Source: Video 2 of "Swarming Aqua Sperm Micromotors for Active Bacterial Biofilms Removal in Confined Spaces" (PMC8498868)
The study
The authors collect sperm from the testes of North African catfish (Clarias gariepinus), which they call Aqua Sperm micromotors or spermbots, and test what they do to bacterial biofilms grown on dishes and inside silicone tubing. Water is added to start sperm motility.

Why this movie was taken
It is one of a set filming sperm with biofilms of different bacteria; the label in the frames names P. aeruginosa. The biofilm was grown in a Petri dish, reported as 24 h at 37 °C. Sperm suspension was spread over it and ultrapure water added. Single panel, inverted microscope, 100X objective, monochrome camera; no fluorescent marker is mentioned for this recording. The green bacteria and orange sperm at top left are a drawn cartoon, not data. Reported sizes: sperm head about 1.5-1.9 µm with a tail over 10 µm; P. aeruginosa about 1.3 µm. Scale bar 10 µm. No clock is printed; frame interval and playback speed are not stated, and many frames are repeats.

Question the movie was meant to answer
What happens, if anything, to the biofilm when sperm and water are added, and how do the sperm behave in it?

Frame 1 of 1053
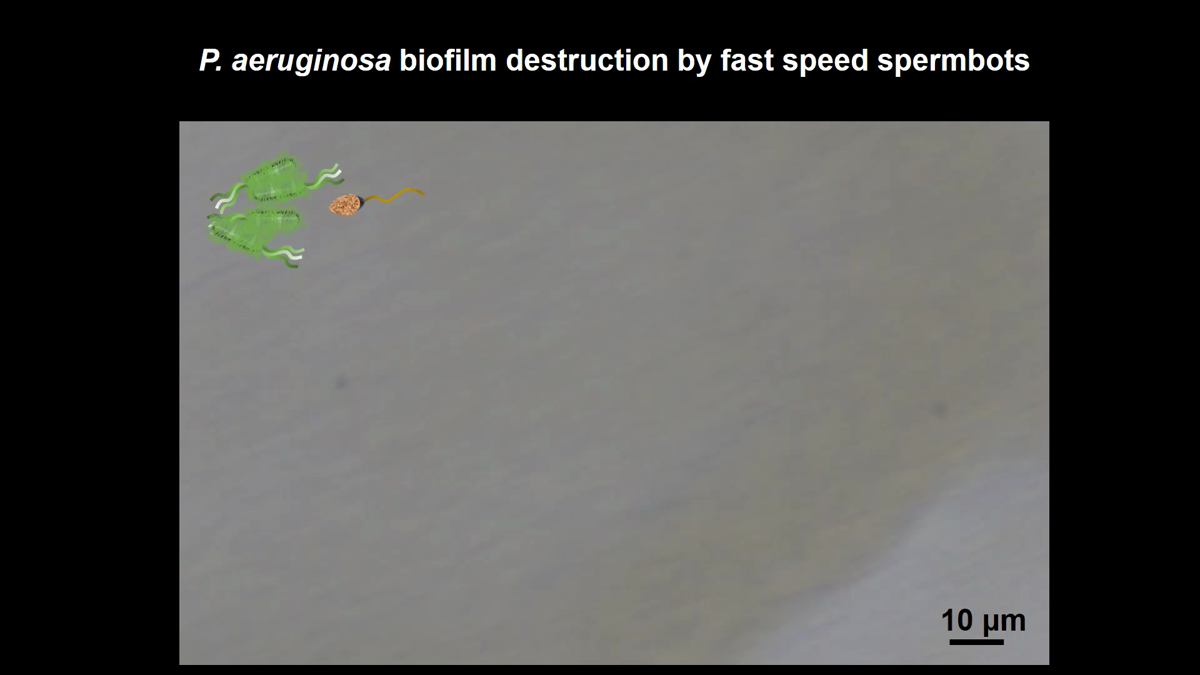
A *Pseudomonas aeruginosa* biofilm is a community of rod-shaped bacteria held to a surface, and to each other, by a matrix they secrete, known from other work to contain polysaccharides, extracellular DNA and proteins. That matrix is viscoelastic: it yields slowly under weak forces but can tear or shed clumps under stronger ones. The other partner is catfish sperm, which in freshwater fish generally stay quiescent in the testis and start beating when water lowers the osmolality around them. Dynein motors then bend the flagellum, burning ATP, usually for only a minute or so. The experiment asks whether that beating can push, shear or break the matrix. Adding water could itself swell or lift the film, so sperm contact and timing will matter.

At this moment the biofilm seems to be an intact, continuous layer: a nearly uniform, faintly streaked sheet fills most of the field and ends at a smooth margin, beyond which lies a brighter area, probably bare dish or fluid. Individual bacteria cannot be resolved, probably because they are packed in matrix and slightly out of focus. No sperm can be identified; the two small dark spots lack visible tails and could be cells or debris. Motility cannot be judged from one frame.

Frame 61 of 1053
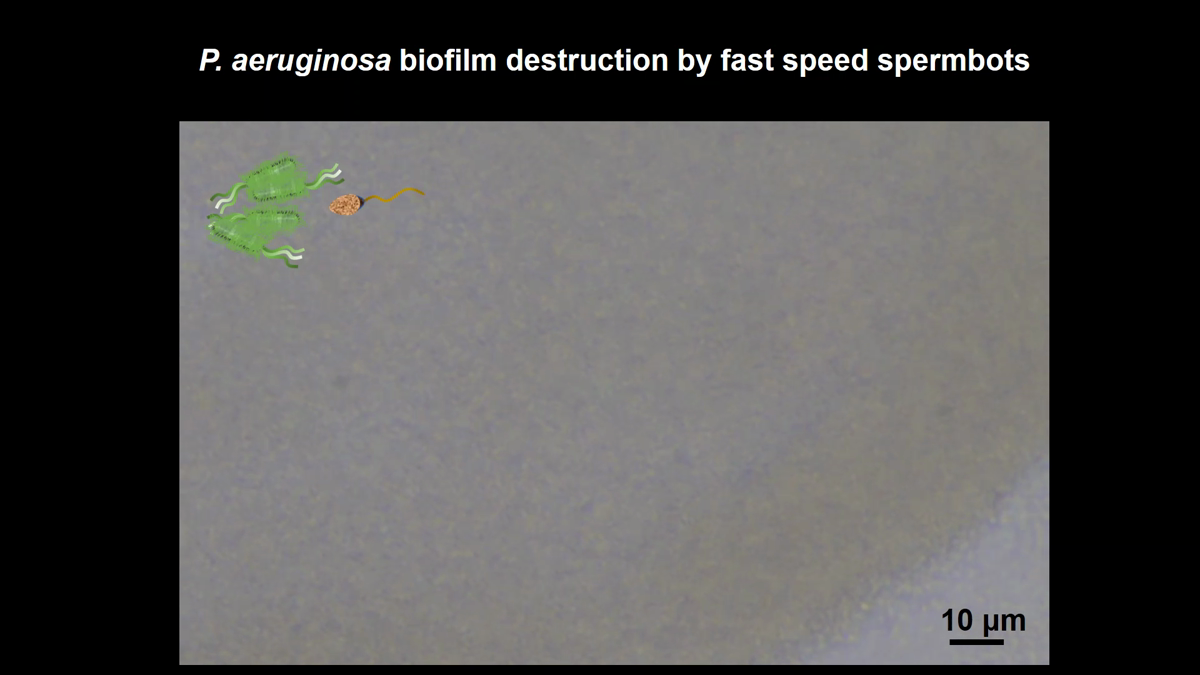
The biofilm holds together as one sheet, with no gap, tear or detached clump, and no sperm can be identified, so nothing here can yet be credited to flagellar beating. What becomes visible is its makeup: the sheet has a fine grain near the micrometre scale, as expected of packed *P. aeruginosa* rods. The grain resolves as an early slide slows down, so the smooth, streaked look at the start was mostly motion blur.

The whole sheet slides nearly 20 µm, largely along its own margin, within about the first ten frames, and near frames 31-49 it slides roughly 10 µm back. The grain moves together and its pattern stays partly recognisable, which suits a moved stage or dish better than growth or swelling, and it suggests bacteria bound to their neighbours. The margin lies a few micrometres farther over the clear area and looks ragged once sharp. Grains also appear beyond it, perhaps loosely held or free bacteria.

The dark spots stay put while the sheet slides, and the same spots sit at the same places in recordings of other bacteria and of sperm alone, so they are dirt in the optics.

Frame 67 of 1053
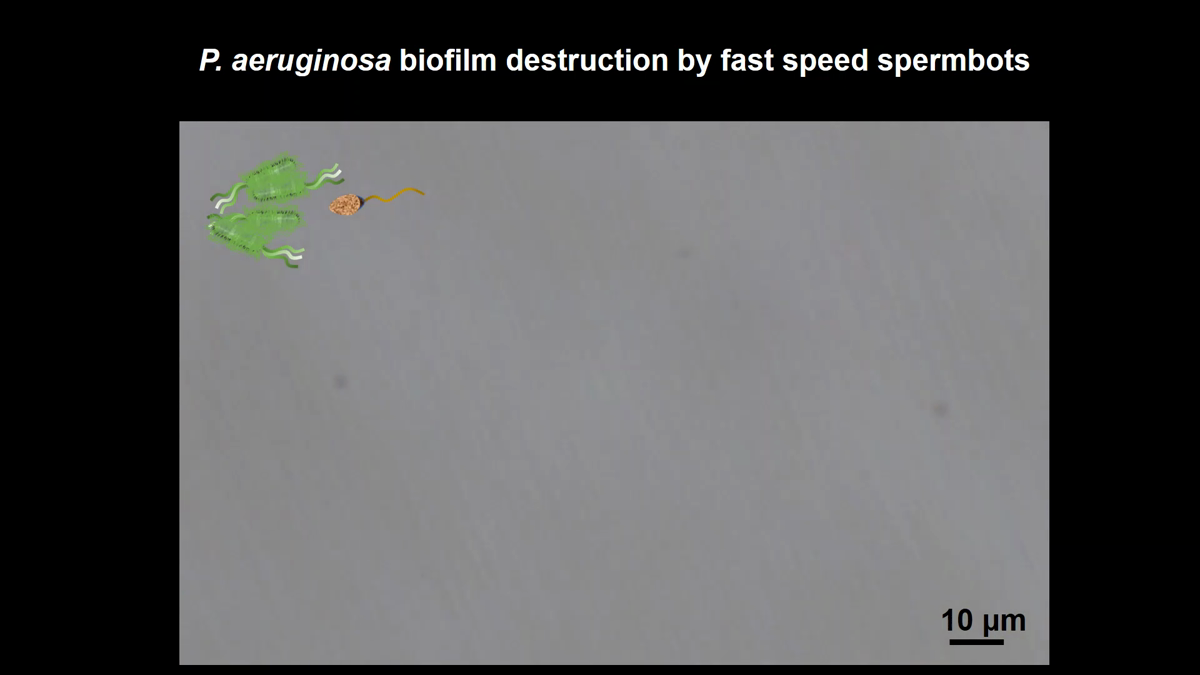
The biofilm has most likely been carried past the objective rather than broken up: its grain and margin vanish within a couple of frames, leaving faint parallel streaks that all run the same way, at a different angle from the streaks at the very start. The dense rim slides out of view toward the clear side, so the view is probably moving inward over the film. A matrix torn by sperm should fail locally, with gaps, fragments and drifting bacteria around the beating cells; none of these appears, and neither does any sperm. Fast flow that lifts or slides the whole film is possible but less supported.

The field also brightens by about 7% as the rim leaves. The film passing by now is therefore probably thinner than the part near its margin, because fewer packed cells scatter less light, although an exposure change would look similar. This brightening travels with the movement, so it is not evidence that film was cleared where it lay. The film's condition cannot be judged until the bacteria are sharp again.

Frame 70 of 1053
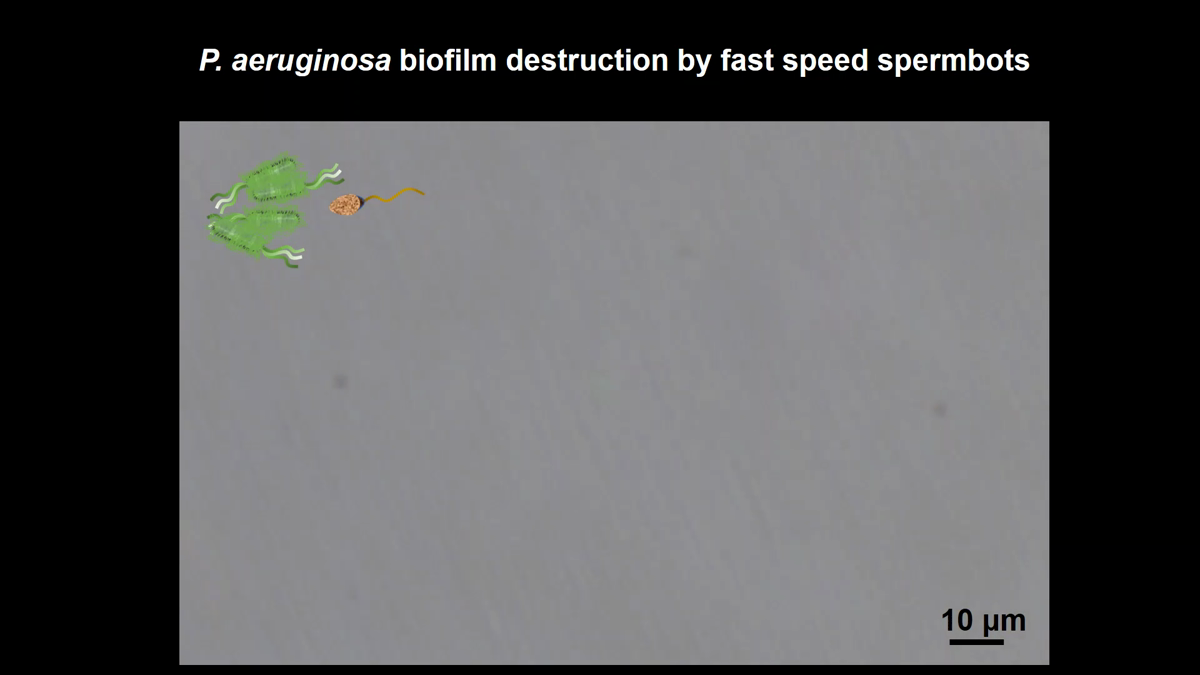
The biofilm shows no biological change that can be read here: the bacteria remain smeared into faint parallel streaks across the whole field, with no grain, margin, gap or fragment resolved and no recognisable sperm. The streaks keep roughly the same slant while their fine pattern changes, and the dark spots stay fixed, so the film is probably still being carried past the objective as one sheet. Beating sperm would be expected to stir the bacteria locally and in varied directions, not smear everything one way.

Bulk flow sliding the film along remains possible, since water was added, but a moving stage explains the uniformity more simply. Because blur this strong could also hide a sperm head under 2 µm wide and its thinner flagellum, their absence from view does not mean that none are present or active. Any damage to the matrix has to be judged once the bacteria are resolved again.

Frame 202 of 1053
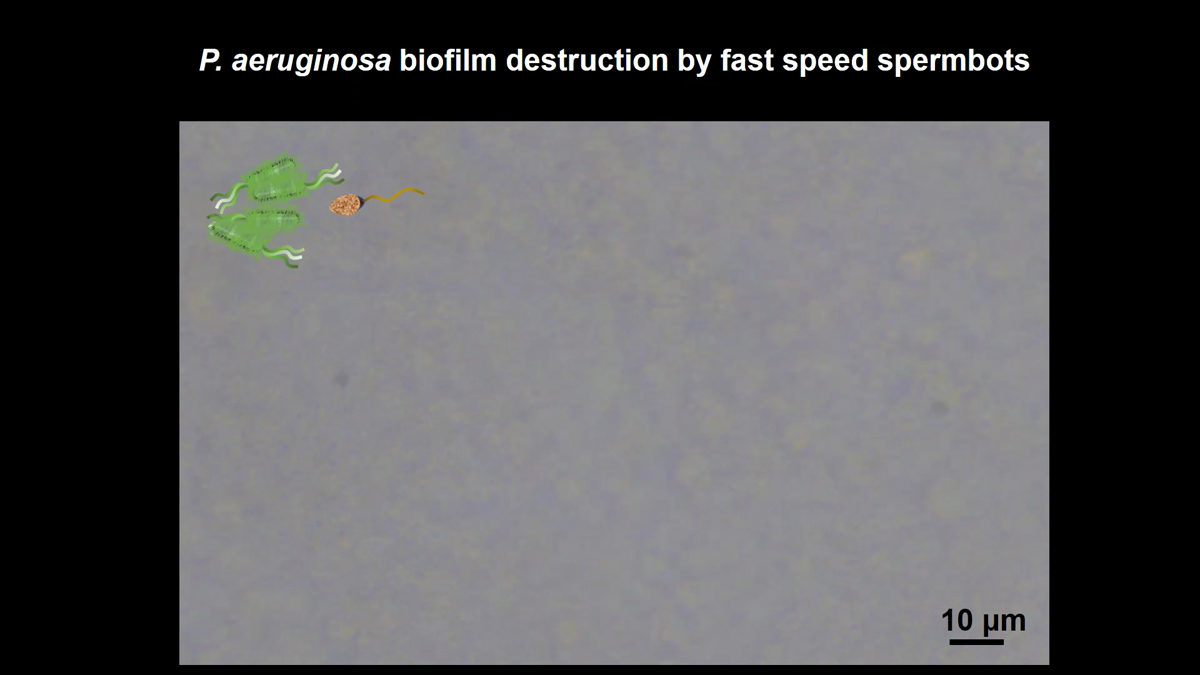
The bacteria come out of the smear as a layer of micrometre-scale grain, probably packed *P. aeruginosa*, with no tear, channel or detached clump and no margin in view. The layer passes nearly as much light as the clear area beyond the earlier margin did, so it is probably thinner here than the sheet first seen, unless the exposure changed.

While the grain is sharp, these bacteria behave as weakly held cells. Single grains can be followed for many frames: each jostles by about a quarter of a micrometre every two frames, and together they creep a few micrometres in one direction. Part of the fine pattern is lost within four frames and most of it within about twenty, whereas patches several micrometres wide last longer. Brownian jostling in a soft, wet matrix plus slow drift or gentle flow would do this; nothing moves fast enough or locally enough to suggest a beating flagellum.

From about frame 180 the grain softens into coarse mottling without directional streaks. That is probably loss of focus, not matrix dissolving. No sperm is recognisable at any point.

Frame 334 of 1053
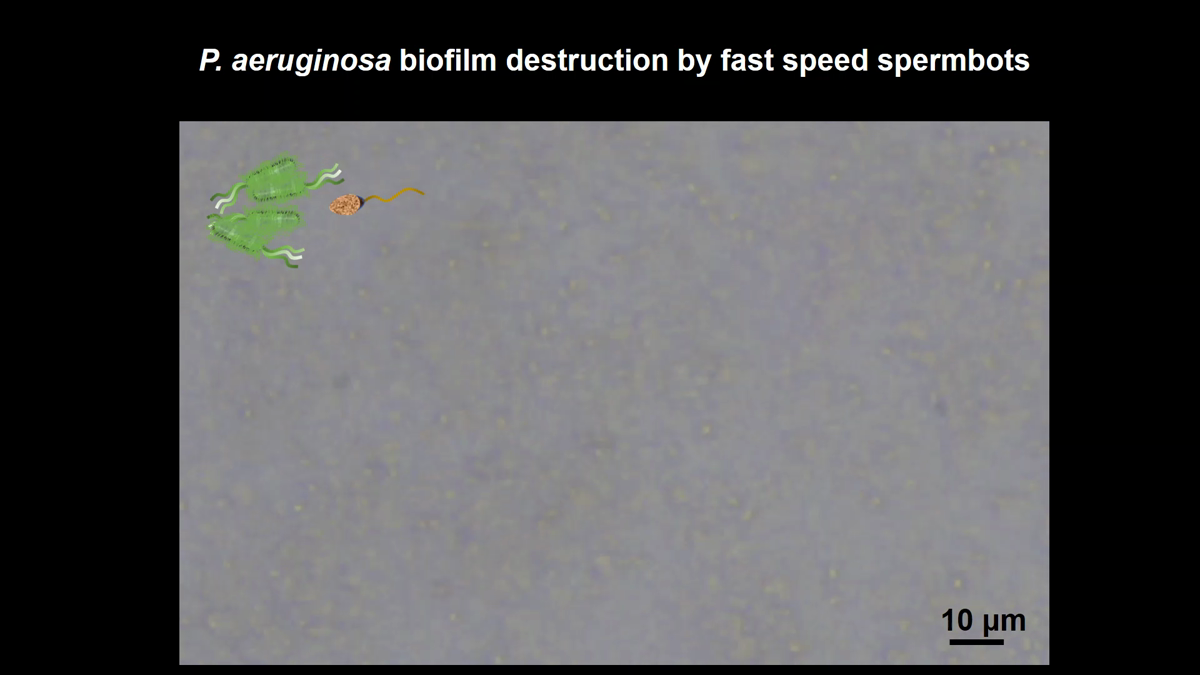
A second, much faster population now appears over the slow bacterial grain. As focus returns, near frames 205-227, separate bright points with a dark surround cross the field; the few that can be followed run nearly straight, about 4 to 8 µm every two frames and mostly in a shared direction. Between them fine grain still holds its place, so this is not the whole film sliding. They are probably sperm heads, because catfish sperm filmed alone in water at this magnification show the same bright centre and dark ring, but no flagellum is resolved and freed bacteria could look alike. The shared direction suggests flow at least carries them. They were absent from the last sharp view, though they may have arrived during the blur.

The film underneath then loses its hold. Fine grain that partly persisted at frames 221-229 is replaced almost everywhere by about frame 260, although sharpness drops little. Cells being shaken loose or stirred would do this; so would fast cells hiding the film, or a focal plane moved into the fluid. No clearing spreads from any one place, so beating flagella are a plausible cause but not a shown one.

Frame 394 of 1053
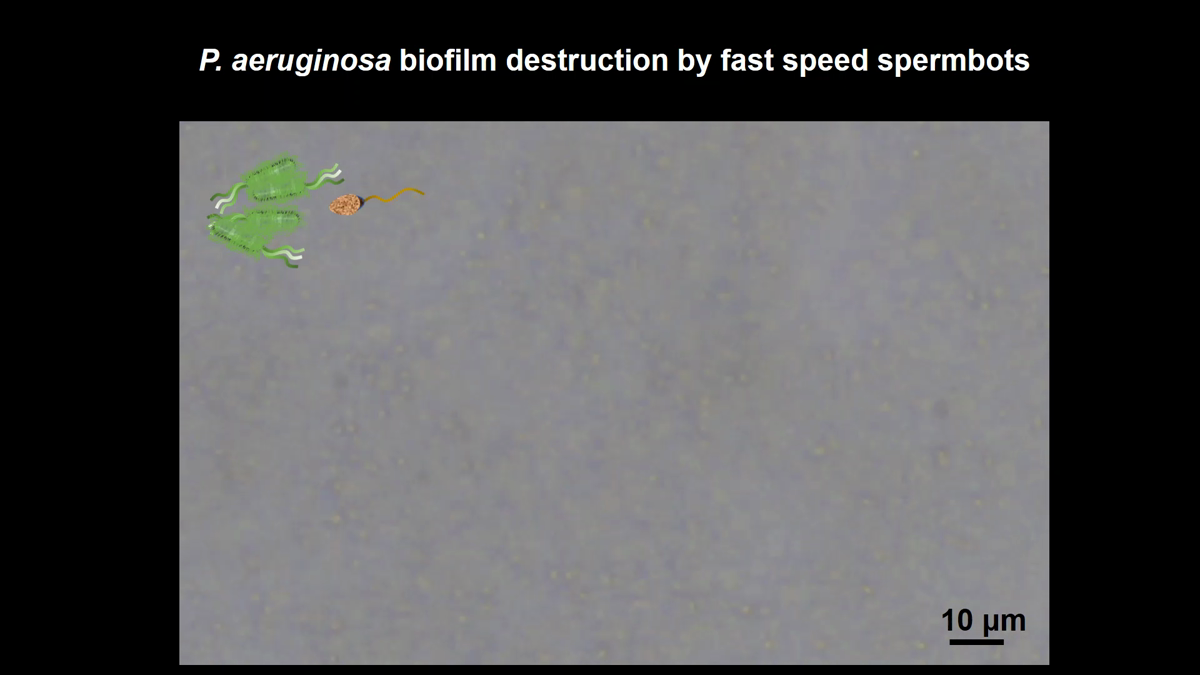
The cells in focus stay free and fast-moving: bright points with dark surrounds keep appearing and vanishing, almost nothing of the fine pattern survives from one moment to the next, and none of the earlier slow grain is seen holding its place. The points are probably sperm heads, freed bacteria or both; the bright centre is near the size of either, and no flagellum is resolved. *P. aeruginosa* can swim, but its own swimming is not needed to explain this: in the companion recording of *S. aureus*, which has no flagella, a steady film gives way to the same rapid turnover of similar points.

Broad dark clouds, several micrometres wide or more, outlast the points and change more slowly. They suit drifting masses of cells above or below focus, though not proven.

The field dims by about 2% and the sharp points become somewhat fewer. A growing load of suspended material in the light path could do both, and so could a lamp or focus change. Film being cleared should instead let more light through. No cleared track opens.

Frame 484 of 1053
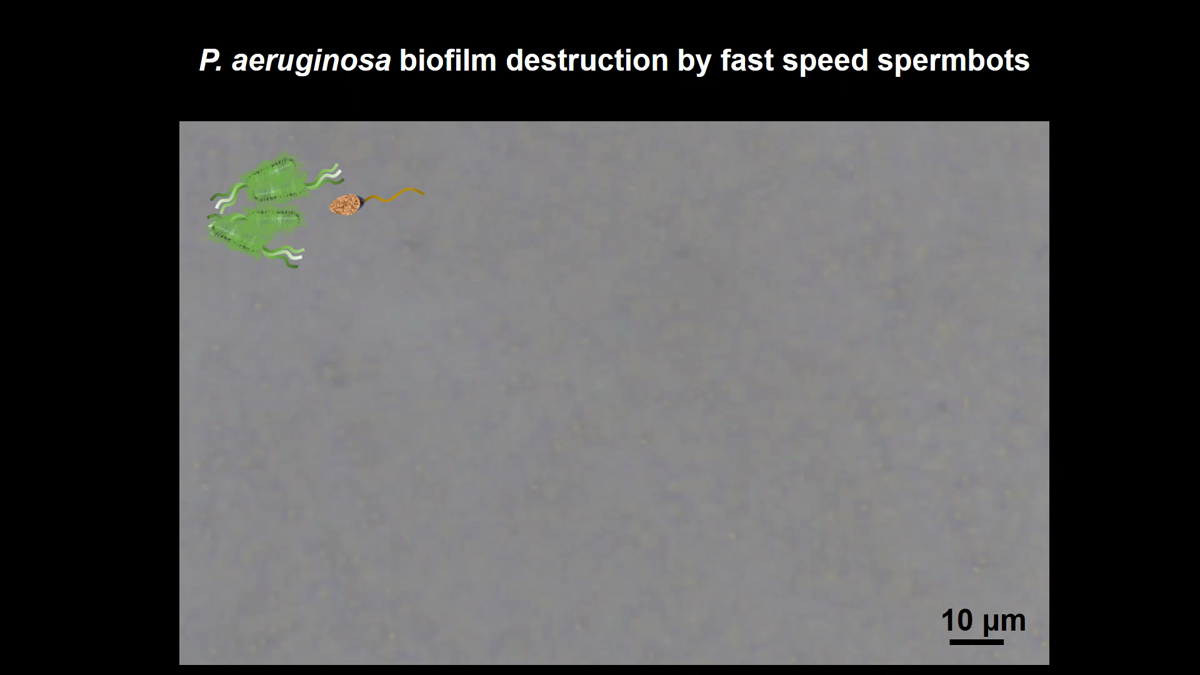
The freely moving cells lose definition across the whole region: sharp bright points become fewer and fainter, falling by roughly 40% between the start and end of the interval and leaving weak mottling. Those that remain still never keep an arrangement, so the medium in focus is still being stirred or swum through. Whether they are sperm heads or freed bacteria cannot be told from a bright point alone.

The fade is gradual and widespread, so the focal plane may be drifting away from most cells, or cells may be leaving it. The field also dims slightly while it loses detail. Matrix dissolving into clear water should brighten it; cells dispersing into the fluid above could instead scatter light and soften the view, if the lamp was steady. The fade should therefore not be read as biofilm removed.

The broad dark patches do not stay in one place, which fits drifting clouds of cells better than fixed uneven lighting. No flagellum or spreading cleared track is recognisable, so the part played by sperm remains unresolved.

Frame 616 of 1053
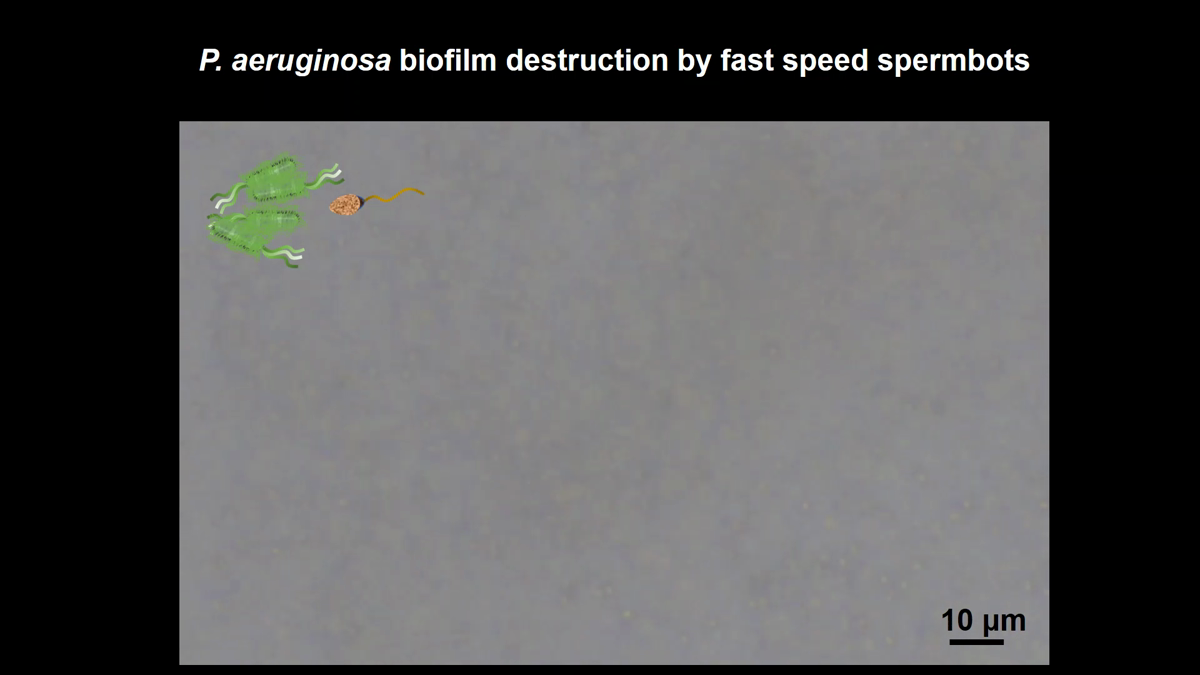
The cells show no clear new behaviour here. The sharp points that probably mark sperm heads or freed bacteria thin out further, and those that remain still do not keep their positions from one moment to the next, so the cells in focus are moving freely, driven by swimming, flow or both. Broad dark clouds form and shift on a slower scale, as drifting masses of suspended cells would.

Fewer sharp points could mean that cells have spread into the fluid or settled, but continued focus drift explains a slow, field-wide fade equally well. The transmitted light does not rise as the points thin out, so the field is not becoming more transparent as an emptied dish would. Cell loss caused by sperm should begin as local tracks or clearings around beating flagella, and none is recognisable. The fade therefore does not show that biofilm was destroyed.

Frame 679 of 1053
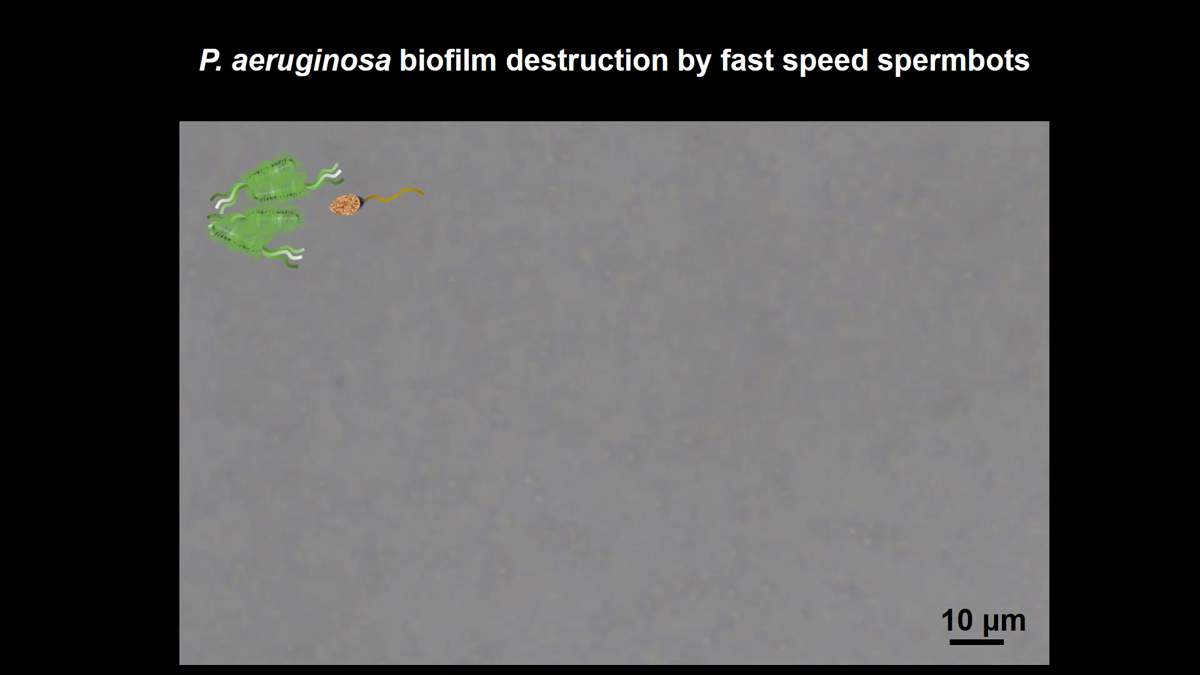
The cells in focus show the same behaviour, only fainter: the region stays a mottled field in which a few micrometre-scale points are distinct at a time, and none persists at one spot. That still suits cells, sperm heads or bacteria, passing freely in and out of a thin focal plane, but it cannot separate swimming from flow and Brownian motion.

The fade has slowed but not stopped, with sharp points a little over half as common as in the interval before. The light passing through hardly changes, so this continuing loss of sharp points is not matched by a clearing of the field.

A faint dark spot keeps its place while the mottling changes around it, as dirt in the optics would. Sperm action on the film therefore remains undemonstrated here.

